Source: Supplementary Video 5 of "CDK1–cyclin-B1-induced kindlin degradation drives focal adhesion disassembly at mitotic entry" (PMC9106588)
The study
The authors study kindlins, adaptor proteins that activate integrins at focal adhesions (the sites where cells grip the substrate), and ask what they do when cultured cells enter and pass through mitosis. They compare cells carrying normal or altered kindlin-2.

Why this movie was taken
It is one of a set of matching movies of different kindlin-2 versions. The cells are mouse fibroblasts whose own kindlin-1 and kindlin-2 genes were deleted and which instead express EGFP-tagged kindlin-2 SWAP (label K2-SWAP), in which a flexible loop of the F1 domain is replaced by the corresponding loop of kindlin-3. They sit on fibronectin. They were held at the G2/M border with the CDK1 inhibitor RO3306, and filming began immediately after it was washed out. Imaging is phase contrast only; no fluorescence is shown. Left: overview with a white box; right: the boxed area enlarged. One image every 5 min, with the printed clock running from 0 to 195 min. Scale bars 50 µm (left) and 30 µm (right).

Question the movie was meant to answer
After release from the arrest, does the shape of these cells change, and do they divide, and if so when?

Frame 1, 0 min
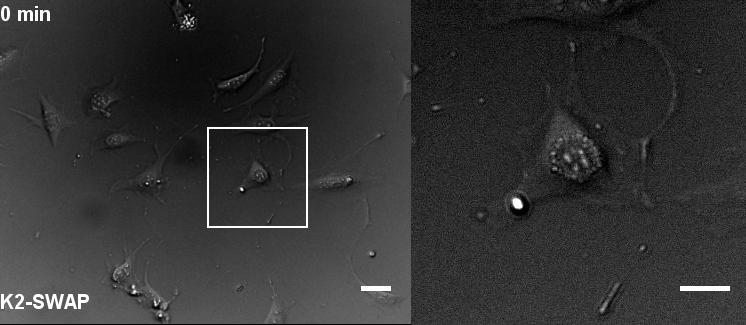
These mouse fibroblasts grip fibronectin through integrins, whose heads bind the matrix while talin and kindlin bind their tails inside the cell, activating them and linking them to actin. With their own kindlin-1 and -2 deleted, the cells depend on kindlin-2 SWAP, so their spread shapes suggest that this version still supports adhesion. At mitotic entry, cyclin B-CDK1 normally condenses the chromosomes and breaks down the nuclear envelope, while adhesions shrink and cortical actomyosin tension and osmotic pressure round the cell up; division and respreading follow. In other work, the adhesion loss depends on CDK1 phosphorylating kindlin, which is then ubiquitinated and degraded [PMC9406542]. RO3306 blocks CDK1, and its washout lets the held cells enter mitosis roughly together. The test is whether exchanging the kindlin-2 F1 loop alters the rounding or the division.

At time zero most cells are still in their arrested, interphase-like state: flat, angular or spindle-shaped, with long thin processes. One cell in the lower group is more compact, with a ruffled fringe, and a refractile clump hides part of another near the upper border. The enlarged cell is roughly triangular, with a faint, thin lamella tapering away from a thicker nuclear region. Granules, probably vesicles or other organelles, ring that nucleus, and several bright bodies inside it are probably nucleoli. Nucleoli disperse in prophase, so CDK1 has probably not yet driven mitotic entry here. The bright refractile body beside it is far too small to be a rounded mitotic cell.

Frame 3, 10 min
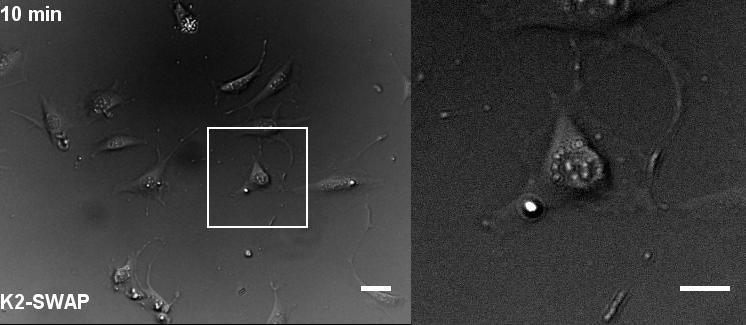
The enlarged cell is still in late G2 or, at most, at the very start of prophase: ten minutes after washout it has neither rounded nor let go of fibronectin. Its body stays triangular, with the tapering lamella still extended, so its integrin adhesions are probably still carrying load. The bright intranuclear bodies, probably nucleoli, also persist, which argues against advanced chromosome condensation or nuclear envelope breakdown.

The visible change is around the nucleus, where the even ring of fine granules gives way by 5 min to fewer, coarser vesicles, some now at the base of the lamella. Motors moving organelles along microtubules could do this within minutes, though a small focus shift could contribute, so it is not evidence of mitotic entry.

Most neighbours also remain spread. In RPE-1 cells, mitotic cells are all still in prophase 20 min after RO3306 washout [PMC12112338], so ten minutes alone would not be alarming. In the matching wild-type kindlin-2 movie, however, the enlarged cell is a sphere by 5 min and about a dozen cells are round by 10-15 min, so K2-SWAP cells already look slower.

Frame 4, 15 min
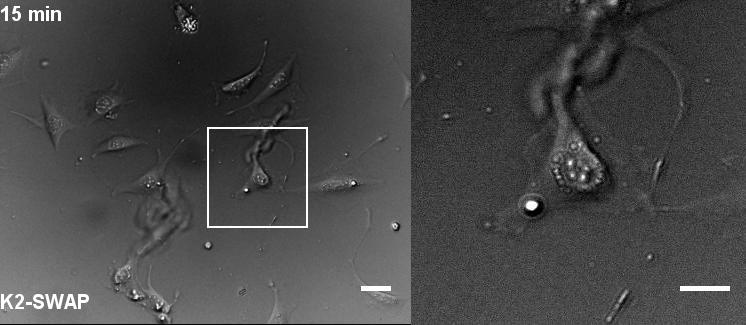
The enlarged cell still holds its fibronectin contacts and has not visibly entered mitosis. The bright intranuclear bodies, probably nucleoli, remain distinct, and vesicles still ring the nucleus, so nuclear envelope breakdown is unlikely. Its outline does change: the triangle becomes more of a teardrop, with a narrower neck where the lamella tapered. Actomyosin may be drawing in the thin lamella as some adhesions weaken, an early step toward rounding, but one interval cannot separate that from ordinary interphase retraction.

The long, blurred strands that now meet the neck are probably not a new protrusion. They span tens of micrometres after only 5 min, whereas fibroblast edges usually advance about a micrometre per minute, and similar strands appear at once beside other cells. They are more likely out-of-focus material, perhaps remains of dead cells, drifting above the layer, and may exaggerate the neck's contrast. Most neighbours stay spread, so no synchronous rounding has begun.

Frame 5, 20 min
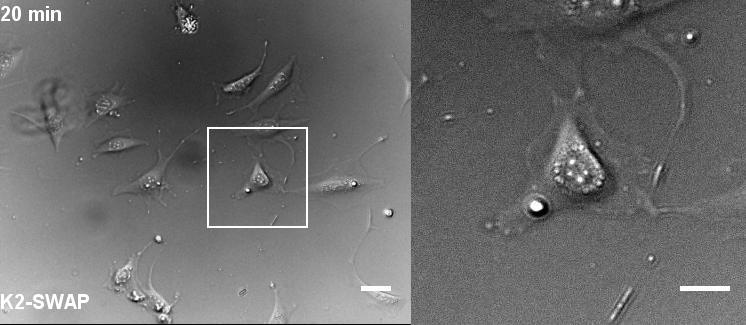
The enlarged cell is still spread on fibronectin and shows no clear mitotic entry 20 min after CDK1 was released. With the drifting strands gone from above it, its body is again a broad-based triangle tapering to a point, with fine processes beyond the tip. The teardrop neck I read at 15 min as possible actomyosin retraction was therefore probably exaggerated by that overlying material. Similar blurred strands now lie over a different cell, which supports the view that they float free and are not protrusions.

The tapered corners suggest that integrin adhesions still resist the cell's contractility; if those anchors were released, cortical tension would tend to round it up. Several bright bodies, probably nucleoli, remain visible in the nuclear region, arguing against late prophase, though phase contrast cannot show early chromatin condensation. The neighbouring spindle-shaped cells also keep their long processes, so K2-SWAP cells as a group have not yet begun rounding.

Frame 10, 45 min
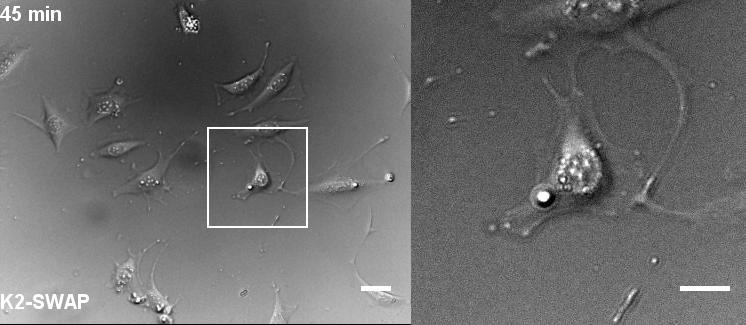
The enlarged cell now seems to be drawing in its thin lamella while its anchor points hold, but it has not rounded 45 min after washout. The body keeps its tapered tip and forked fine processes, while the part around the nucleus becomes more rounded. The thin margins stand out as inward-curving edges, most clearly between 40 and 45 min, when the basal process sharpens. Inward-curved edges are what contractile cortex produces between remaining integrin adhesions, so these contacts probably still bear load. This could be an early step toward rounding, but ordinary interphase retraction would look the same. The refractile body beside the cell also moves several micrometres toward the nucleus; it may be loosely attached, so it does not by itself report lamella retraction.

The bright bodies over the nucleus, probably nucleoli, persist among coarser surrounding vesicles, so nuclear envelope breakdown remains unlikely. Neighbours keep their spindle or star shapes, and none divides: K2-SWAP cells show no synchronous mitotic entry yet. In the matching wild-type movie the enlarged cell has already cleaved, at 30 min, and others are dividing. The delay therefore goes with the exchanged loop, although few cells are in view here and how many were held in G2 is unknown.

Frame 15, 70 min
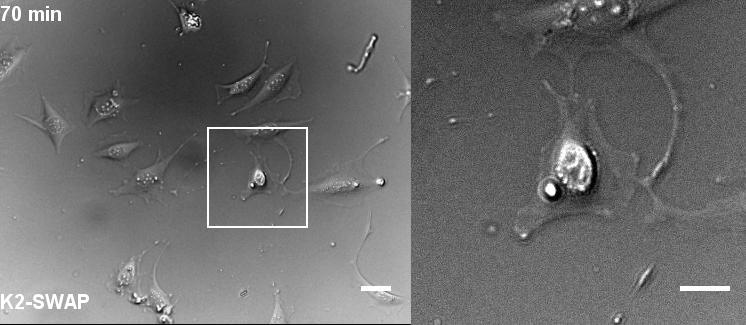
The enlarged cell is now thickening around its nucleus while its thin margins stay on fibronectin, the first plausible sign of mitotic rounding. From about 60 min the central body becomes more compact and refractile, with a sharp, dark side margin by 65-70 min, as expected if contractile cortex and osmotic pressure are raising it. Its brightness over background rises by about half between 50 and 70 min. The basal edge remains an inward-curving arc between anchored corners, and the forked apical processes persist. Integrin contacts there probably still hold; only the outermost end of the basal process has withdrawn, leaving a small remnant.

The separate bright nuclear bodies, distinct until 50 min, elongate by 55 min, then give way to coarse, irregular patches, and the surrounding vesicles become less distinct. Loss of nucleoli and condensation of chromatin in prophase would do this and fits the simultaneous thickening, but vesicles crowding over a thicker nucleus could look similar, and phase contrast cannot show envelope breakdown.

Most neighbours remain spread and none divides, so mitotic entry, if this is it, is not synchronous and comes about an hour later than in the wild-type cell of the matching movie.

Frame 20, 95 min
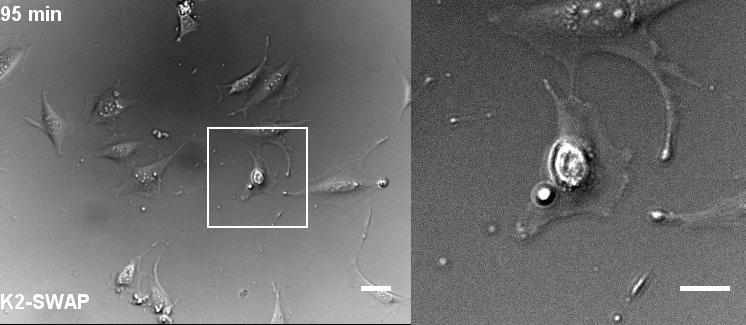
The enlarged cell domes further but does not complete rounding: 95 min after washout, its lamella still spreads on fibronectin between anchored corners. The refractile centre shrinks from about 700 µm² at 50 min to 570 µm² and becomes a more regular oval, and from 85-90 min a bright rim curves along the side opposite the earlier dark margin. Cortical tension is probably raising the body while integrin adhesions hold the periphery. A refractile body sitting on a still-spread lamella is also what fibroblasts with kindlin-2 5SA show in the companion movies, one described as failing mitotic rounding. Coarse patches still fill the centre, showing neither a metaphase plate nor separating chromosomes. A thickened interphase cell cannot be excluded.

The compact cell in the lower group changes in the same way: from about 80 min it draws in its ruffled fringe and becomes a smooth, bright oval, still tied to the fibronectin by a long process. Doming is therefore not peculiar to one cell.

Beside the enlarged cell, processes of two neighbours lose contact by about 80 min. Their ends then withdraw by roughly 10 and 20 µm and become blunt and thick, as expected when tensed processes lose their hold and actomyosin pulls them back. Their cell bodies remain spread, so this is probably local retraction. No cell visibly divides.

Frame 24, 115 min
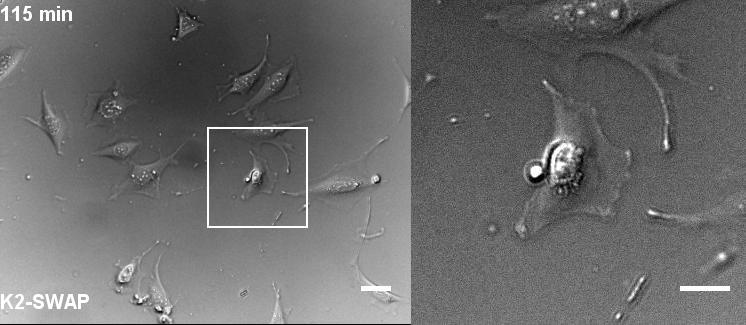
The enlarged cell reaches its most compact state and stops short of rounding. At 100-105 min its refractile oval is about 30 by 23 µm, close to the 27 by 22 µm of a rounded cell in the matching wild-type movie, yet its lamella remains anchored to fibronectin, with clear corners joined by inward-curving margins and a slightly broader base. The body thus contracts almost as a mitotic cell does while the periphery fails to let go. That combination would be expected if mitosis had begun but K2-SWAP adhesions were not dismantled; a contracted interphase cell remains the alternative. Bright cross-bars appear in the centre at 110 min but are broken up by 115 min; they are multiple and brief, so they do not identify a metaphase plate or anaphase. By 115 min the smooth oval is less regular and dark vesicles cluster along its base and side, so the doming is beginning to reverse.

The domed cell in the lower group stays a smooth, bright oval throughout, also without releasing its long process.

Of the two neighbouring processes, one keeps withdrawing slowly, by about 6 µm, while the other thins at its blunt tip and re-extends by several micrometres before pulling part of the way back, as ordinary interphase protrusion would. The refractile body crosses the cell and returns, so it is probably loose debris. No cell visibly divides.

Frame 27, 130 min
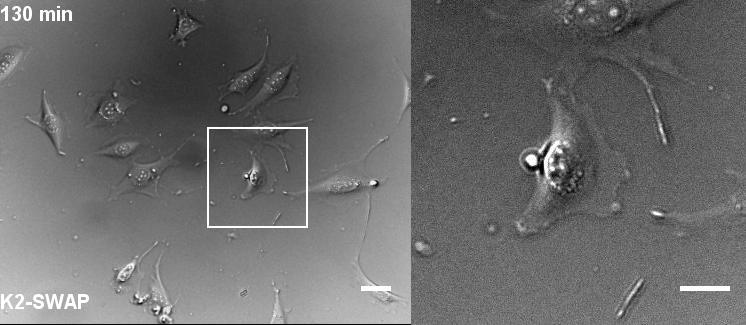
The enlarged cell is losing its dome without having rounded or divided 130 min after washout. Its refractile area falls by almost half between 115 and 130 min as the body flattens against one side. In the centre, the coarse patches give way to several discrete bright bodies, with dark vesicles clustered beside them. If these are nucleoli that dispersed and have re-formed, the nucleus may have left an unfinished mitosis or turned back from prophase; if they were only hidden by the thicker body, it never entered. Phase contrast cannot decide, but their return as the dome flattens fits either.

The cell edge is being remodelled as in an interphase fibroblast. Its apical tip, a single blunt process at 115 min, opens into a small fork by 125 min that persists, so actin is probably still building protrusions there. The thin side lamella becomes fainter, and its lower corner shrinks to a bead by 130 min. This may be flattening or local retraction around a remaining attachment, but the opposite basal corner holds, so integrin adhesions are not being lost all around the cell.

The domed cell in the lower group is still a smooth oval, though longer and narrower. Both neighbouring processes remain narrow with little net movement. The small round body beside the cell pair drifted in from elsewhere, so it is not a cell rounding in place. No cell visibly divides.

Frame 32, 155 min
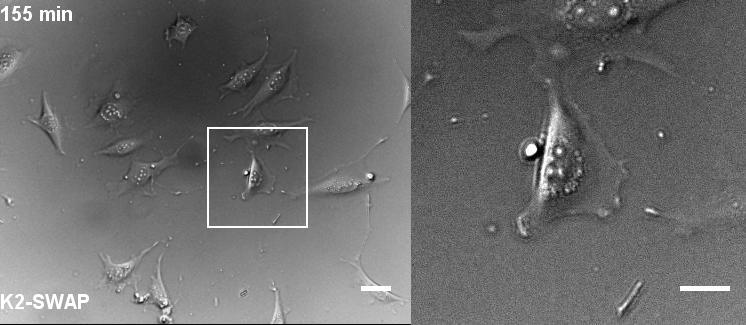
The enlarged cell is again behaving as a spread interphase cell. Between 130 and 140 min what remains of its domed oval becomes a taut triangle with a straight, bright side edge, suggesting actomyosin tension pulling between the apical tip and the basal corner. Both anchors hold and the opposite lamella keeps its corners, so integrin adhesions probably still resist that pull. Three or four discrete bright bodies, probably nucleoli, now persist between frames in a single nuclear area, so the cell is back in an interphase-like state without having divided.

The domed cell in the lower group follows about 15-20 min later. Its smooth oval lengthens by 140 min, then collapses between 145 and 155 min into a broad cell with several protrusions and a visible granular centre. Two K2-SWAP cells have thus domed for about an hour and respread as one cell each, as would be expected from failed mitotic rounding, though a chromatin marker would be needed to prove mitosis.

The neighbour above abruptly loses its long process: after holding until 145 min, the shaft withdraws more than 50 µm by 155 min, leaving a tip remnant on the fibronectin. Such recoil fits tension tearing it from a persistent adhesion. A lobe was already forming on that neighbour's opposite side by 140-145 min and becomes forked by 150 min, so the new protrusion precedes the release and may add to the pull. No cell visibly divides.

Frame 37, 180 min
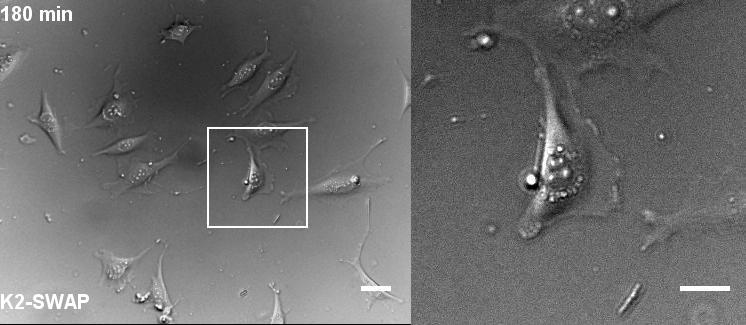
At 180 min the enlarged cell is extending its adhesive front rather than rounding. Its apical tip lengthens from 155 to 165 min into a slender, curved process, which then holds its shape. Actin assembly and new integrin contacts probably support it. Its faint outer end reaches the neighbour's forked extension, so I cannot tell where one cell ends and the other begins. The basal corner and thin side lamella stay anchored, so adhesion to fibronectin persists at both poles.

Several discrete bright bodies, probably nucleoli, remain inside an increasingly distinct ring of vesicles. Such clear exclusion around the nucleus fits an intact envelope. The process tip of the neighbour on the other side also broadens into a small fork by 175 min, another interphase-type protrusion.

RPE-1 cells mostly complete mitosis within about an hour of RO3306 washout [PMC12112338], and wild-type cells in the matching movie round within minutes and divide from 30 min. Here no cell has become a free sphere or divided in three hours; two domed and respread. The wild-type result makes a general failure of the washout protocol unlikely. Blocked rounding is the better explanation for the two domed cells, while the neighbours that stayed flat may not have been in G2 at all.

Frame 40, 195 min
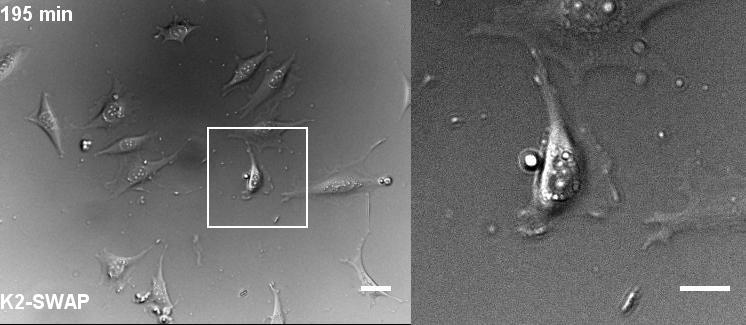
The enlarged cell ends the movie contracting its trailing side, not rounding. Between 180 and 190 min its thick cytoplasm draws up from the basal corner toward the nucleus, leaving a thin, ragged sheet on the fibronectin there that is still present at 195 min. The slender apical process holds, so the cell becomes a teardrop. Actomyosin is probably pulling the rear forward while some integrin contacts still resist, as in a migrating fibroblast; mitotic rounding should draw in both poles. Several bright bodies, probably nucleoli, persist above a tight row of vesicles.

The neighbour beyond the side lamella stays elongated while a refractile body slides off its far end. The paired bodies seen there are not daughter cells, because the elongated cell itself is unchanged beside them.

In 195 min no cell rounds into a sphere or divides, whereas wild-type cells in the matching movie do both within the first hour. In other work, CDK1 phosphorylates kindlin and so triggers its degradation, which dismantles adhesions at mitotic entry [PMC9406542]. If the kindlin-2 F1 loop carries that signal and the kindlin-3 loop does not, K2-SWAP would keep the cell anchored, which fits a body that domes over a lamella that never lets go. That remains an inference, since phase contrast shows neither kindlin, adhesions nor CDK1 activity.

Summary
Fibroblasts grip fibronectin through integrins activated by talin and kindlin and linked to actin. At mitotic entry, CDK1 normally helps dismantle most adhesions, in part by marking kindlin for degradation [PMC9406542], while cortical tension and osmotic pressure round the cell. At 0 min most of these K2-SWAP cells were spread, angular or spindle-shaped. The enlarged cell stayed spread, drew in its margins by 45 min and thickened around its nucleus from about 60 min, as its nucleoli-like bodies gave way to coarse patches. By 100-105 min it was a refractile oval of about 30 by 23 µm, close to a wild-type mitotic cell in size, but its lamella was still anchored. The dome then collapsed: discrete bright bodies, probably nucleoli, were visible again by 130 min and the cell was a taut triangle by 140 min. It extended a slender apical process (155-165 min) and drew in its rear (180-190 min), ending as a teardrop. A cell in the lower group domed in the same way from about 80 to 140 min and respread by 155 min. Neighbours withdrew, regrew or tore off processes. No cell became a free sphere or divided.

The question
Shape changes, but not into a mitotic sphere, and no cell visibly divides within 195 min, so there is no division time to report. The 0 and 20 min frames show spread cells, 100-105 min the closest approach to rounding with the lamella still anchored, 130 min discrete nuclear bodies again, and 195 min a polarized, adherent cell. In the matching wild-type movie the enlarged cell is a sphere at 5 min and cleaves at 30 min, with about a dozen round cells in view by 10-15 min, so the washout protocol works and the difference goes with the kindlin version. The kindlin-2 5SA movies show the same dome on a spread lamella, one described as failing mitotic rounding. Attempted rounding blocked by persistent adhesions is therefore the best reading. It is not proven: phase contrast shows neither CDK1 activity, chromatin nor adhesions, few cells are in view, and how many were in G2 is unknown.

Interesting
First, the enlarged cell's doming (60-130 min) reversed while its lamella stayed anchored. It could be a mitosis that slipped back without dividing, an abandoned prophase or an interphase contraction; I favour failed mitotic rounding, with moderate confidence, because the nuclear bodies vanish and return with the dome and the 5SA cells look alike. In HeLa cells, keeping integrins active also inhibits rounding and successful division [PMC6122981]. A histone marker, a cyclin B1 reporter and DNA content afterwards would separate these.

Second, the cell in the lower group repeated the sequence about 20 min later, domed at about 80-140 min and flat by 155 min. Two cells with the same course make a chance contraction less likely. The cell near the upper border is different: the bright clump on it moves off at 95-100 min, uncovering a cell that was already spread, so it is not an example of respreading. Counting domes per cell in K2-SWAP and wild-type fields with a chromatin marker would show how common failed rounding is.

Third, the neighbour above lost its long process between 145 and 155 min, recoiling more than 50 µm and leaving a tip remnant, after a lobe had begun to form on its opposite side by 140-145 min. K2-SWAP adhesions may release slowly, so that tension tears the tail free. The withdrawal is clear; the cause is a guess. Paxillin turnover and tail-detachment rates in matched cell lines would test it.

